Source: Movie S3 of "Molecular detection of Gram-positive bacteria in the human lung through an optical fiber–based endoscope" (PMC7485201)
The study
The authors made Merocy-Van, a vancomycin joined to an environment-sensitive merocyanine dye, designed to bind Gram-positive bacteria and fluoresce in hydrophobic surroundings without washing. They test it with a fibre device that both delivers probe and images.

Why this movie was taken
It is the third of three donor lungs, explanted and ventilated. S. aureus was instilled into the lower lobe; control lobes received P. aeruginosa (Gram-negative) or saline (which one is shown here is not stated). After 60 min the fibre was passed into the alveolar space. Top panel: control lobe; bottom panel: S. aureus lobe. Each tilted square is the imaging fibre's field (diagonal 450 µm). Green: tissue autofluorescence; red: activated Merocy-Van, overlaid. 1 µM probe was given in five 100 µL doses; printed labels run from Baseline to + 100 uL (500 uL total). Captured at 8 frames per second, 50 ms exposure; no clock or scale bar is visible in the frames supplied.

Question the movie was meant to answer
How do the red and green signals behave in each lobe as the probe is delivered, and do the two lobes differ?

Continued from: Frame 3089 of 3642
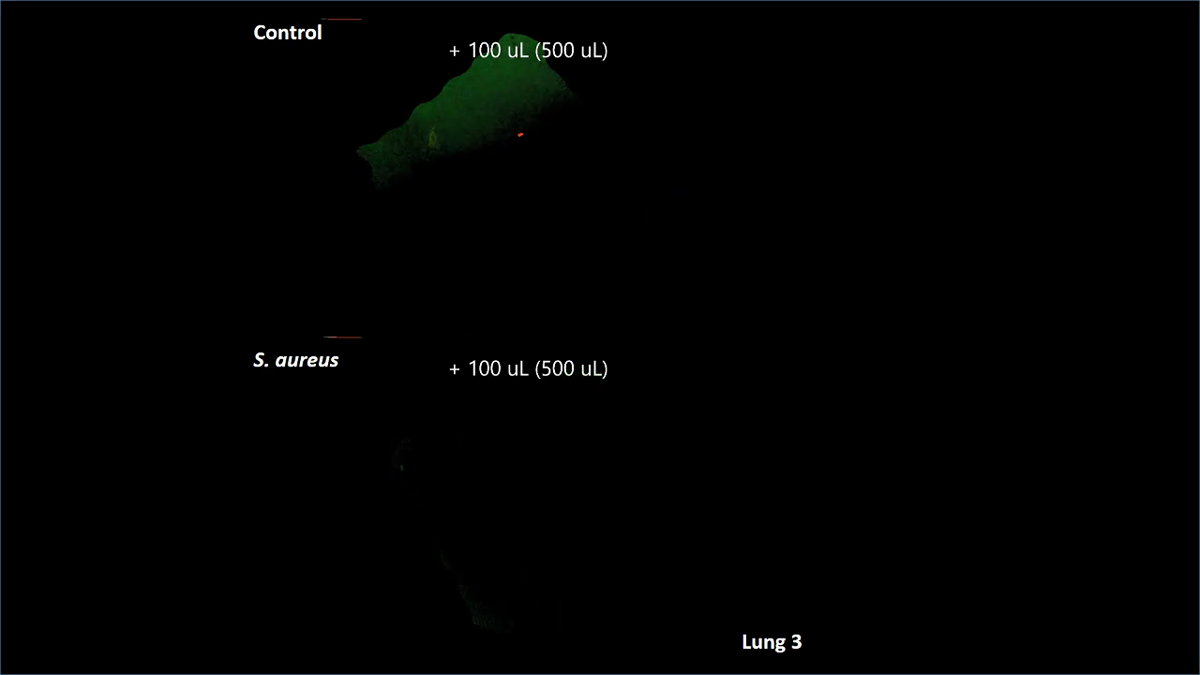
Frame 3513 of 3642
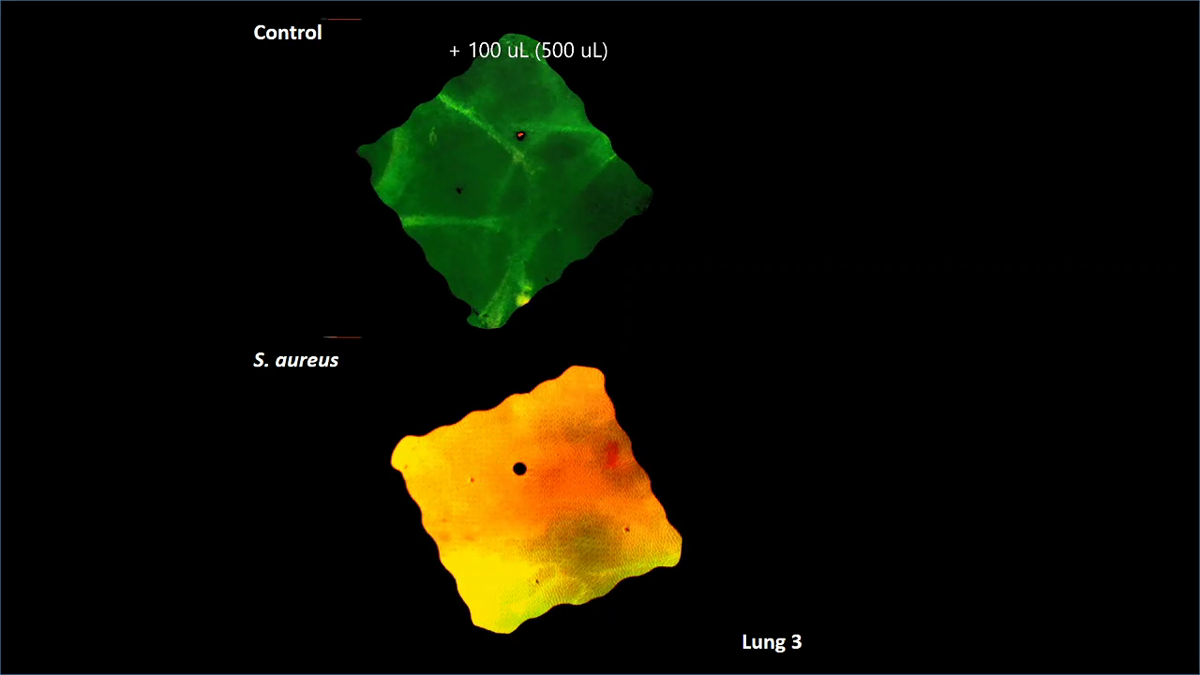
Activated Merocy-Van comes back to the tip in the S. aureus lobe without a further dose label, so dye-bearing material still lies nearby. Probe signal first fills the field, then is lost; autofluorescence twice returns without it, the second time near saturation across most of the field. Probe then returns everywhere except one margin and fills in there over about 6 s, at 30 movie frames per second, probably as fluid or exudate spreads. The probe-free contacts argue strongly against autofluorescence spill and suggest that the dye-bearing material is patchy. No bacteria resolve. Near the end the lobe's label has gone and its image stops changing, so its recording has probably finished.

In the control, the elastin-rich network regains contact, at first in a different arrangement with a thin probe-positive streak beside a strand, then in its earlier one. One side dims and recovers about every 5 s, as expected of a wall moving with each breath. A roughly 20 µm spot beside a strand brightens in both channels, perhaps a macrophage or debris. The older weak patch stays put through these contact changes, so it is probably stuck to the tip. With control contact restored, the large difference between lobes holds, though its bacterial origin remains unproven.

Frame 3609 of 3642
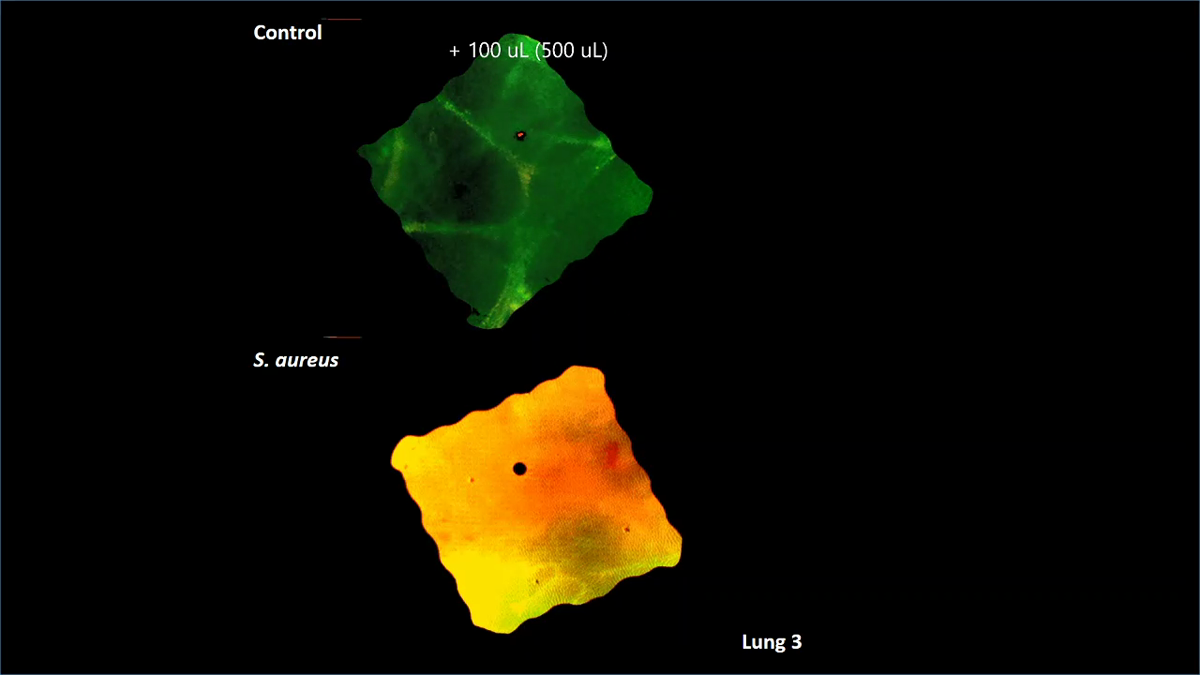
The S. aureus lobe shows no further change at all: every bright and shadowed area keeps its exact place and level, and the dose label is already gone. Even gentle breathing should move something, so this is almost certainly the last image held after the recording ended. It therefore says nothing about whether activated Merocy-Van stays in place or whether fluid has stopped spreading. No bacteria resolve in it.

The control is still live. Its elastin-rich network shifts gently, then rearranges within about half a second, at 30 movie frames per second, one breath after the previous such change. A rounded area about 160 µm across, bordered by strands, darkens as its wall probably lifts off an airspace, while the opposite corner regains contact. The strand junction and one marginal band then show slightly more probe relative to autofluorescence, perhaps dye held on their lining. The bright spot beside the strand spreads, shifts and shrinks toward the margin, so it probably belongs to tissue or mobile debris, whereas the older weak patch stays fixed, as expected of something stuck to the tip. The lobes can now be compared only with the infected lobe's final image.

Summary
In this ventilated human lung, elastin-rich alveolar walls supply most of the autofluorescence, while Merocy-Van should brighten when held in hydrophobic surroundings. Late in the movie the control wall leaves and meets the tip about every 152 frames. At 30 movie frames per second that is 5 s, the 12 breaths per minute used for other ventilated human lungs (PMC9951616), so the movie probably runs at about that rate and lasts near 2 min; times below assume it. At baseline and through the 200 µL label (to about 44 s), neither lobe gains clear probe signal. Walls repeatedly leave the tips, probably with breathing, fluid or fibre handling, with possible bubbles in the infected lobe. Abrupt tissue changes around most new labels are probably switches between recordings.

After the 300 µL labels (from about 47 s), activated dye appears in both lobes. In the S. aureus lobe it returns in broad contacts, and each sudden loss is accompanied or closely followed by loss of tissue contact, which says little about unbinding. Signal becomes much stronger after 500 µL (from about 92 s), is lost, and returns before that recording ends near 116 s; what follows is a held image. The control keeps a shifting elastin network with only weak probe patches on strands and probable debris.

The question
The movie answers partly. The lobes differ: probe signal becomes widespread and strong in the S. aureus lobe but stays weak and local in the control, reaching about 6% of its field after 300 µL and under 1% after 500 µL. Frames 1 and 841 show no clear probe gain; 1729 ends the first sustained difference; 2033 and 2913 show it at matched dose labels; 3402 shows it with control contact restored, before the infected lobe's image freezes. Both companion movies (Lungs 1 and 2) show the same direction. Autofluorescence follows tissue contact in both lobes. It can be strong in the infected lobe with no probe signal (frames 2549, 3235), so autofluorescence does not spill enough to explain the probe signal. The reverse, dye spilling into the autofluorescence channel, may contribute late, when the probe channel saturates. No individual bacteria resolve, and unstable contact and an unspecified control mean this movie alone cannot show that S. aureus binding causes the difference.

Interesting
Activated dye in the S. aureus lobe forms a spreading haze and returns without new doses (frames 1729, 2489, 3402), yet other contacts in the same lobe carry none. The dye-bearing material is therefore probably patchy: exudate, disrupted surfactant or dense bacteria. I am fairly sure of the pattern, unsure of its cause. Recovered fluid could be imaged at high resolution with a bacterial stain, alongside a non-binding merocyanine and vancomycin competition.

Weak probe signal follows control strands and briefly rims an alveolar opening (frames 1485, 2941), and does not grow with dose. Lining lipid or mucus might activate some dye, though spill remains possible; I am moderately sure of the location. Spectral imaging of saline-treated lobes with and without probe would test this.

The infected lobe rarely shows the crisp strands the control does, and looked even at baseline. Inflammatory fluid or injured septa might blur them, but the infected lobe of Lung 1 shows crisp strands at baseline, so tip position is the likelier explanation here. Repeated blinded sampling of several sites, with matched elastin histology and wet-to-dry weights, could separate these.

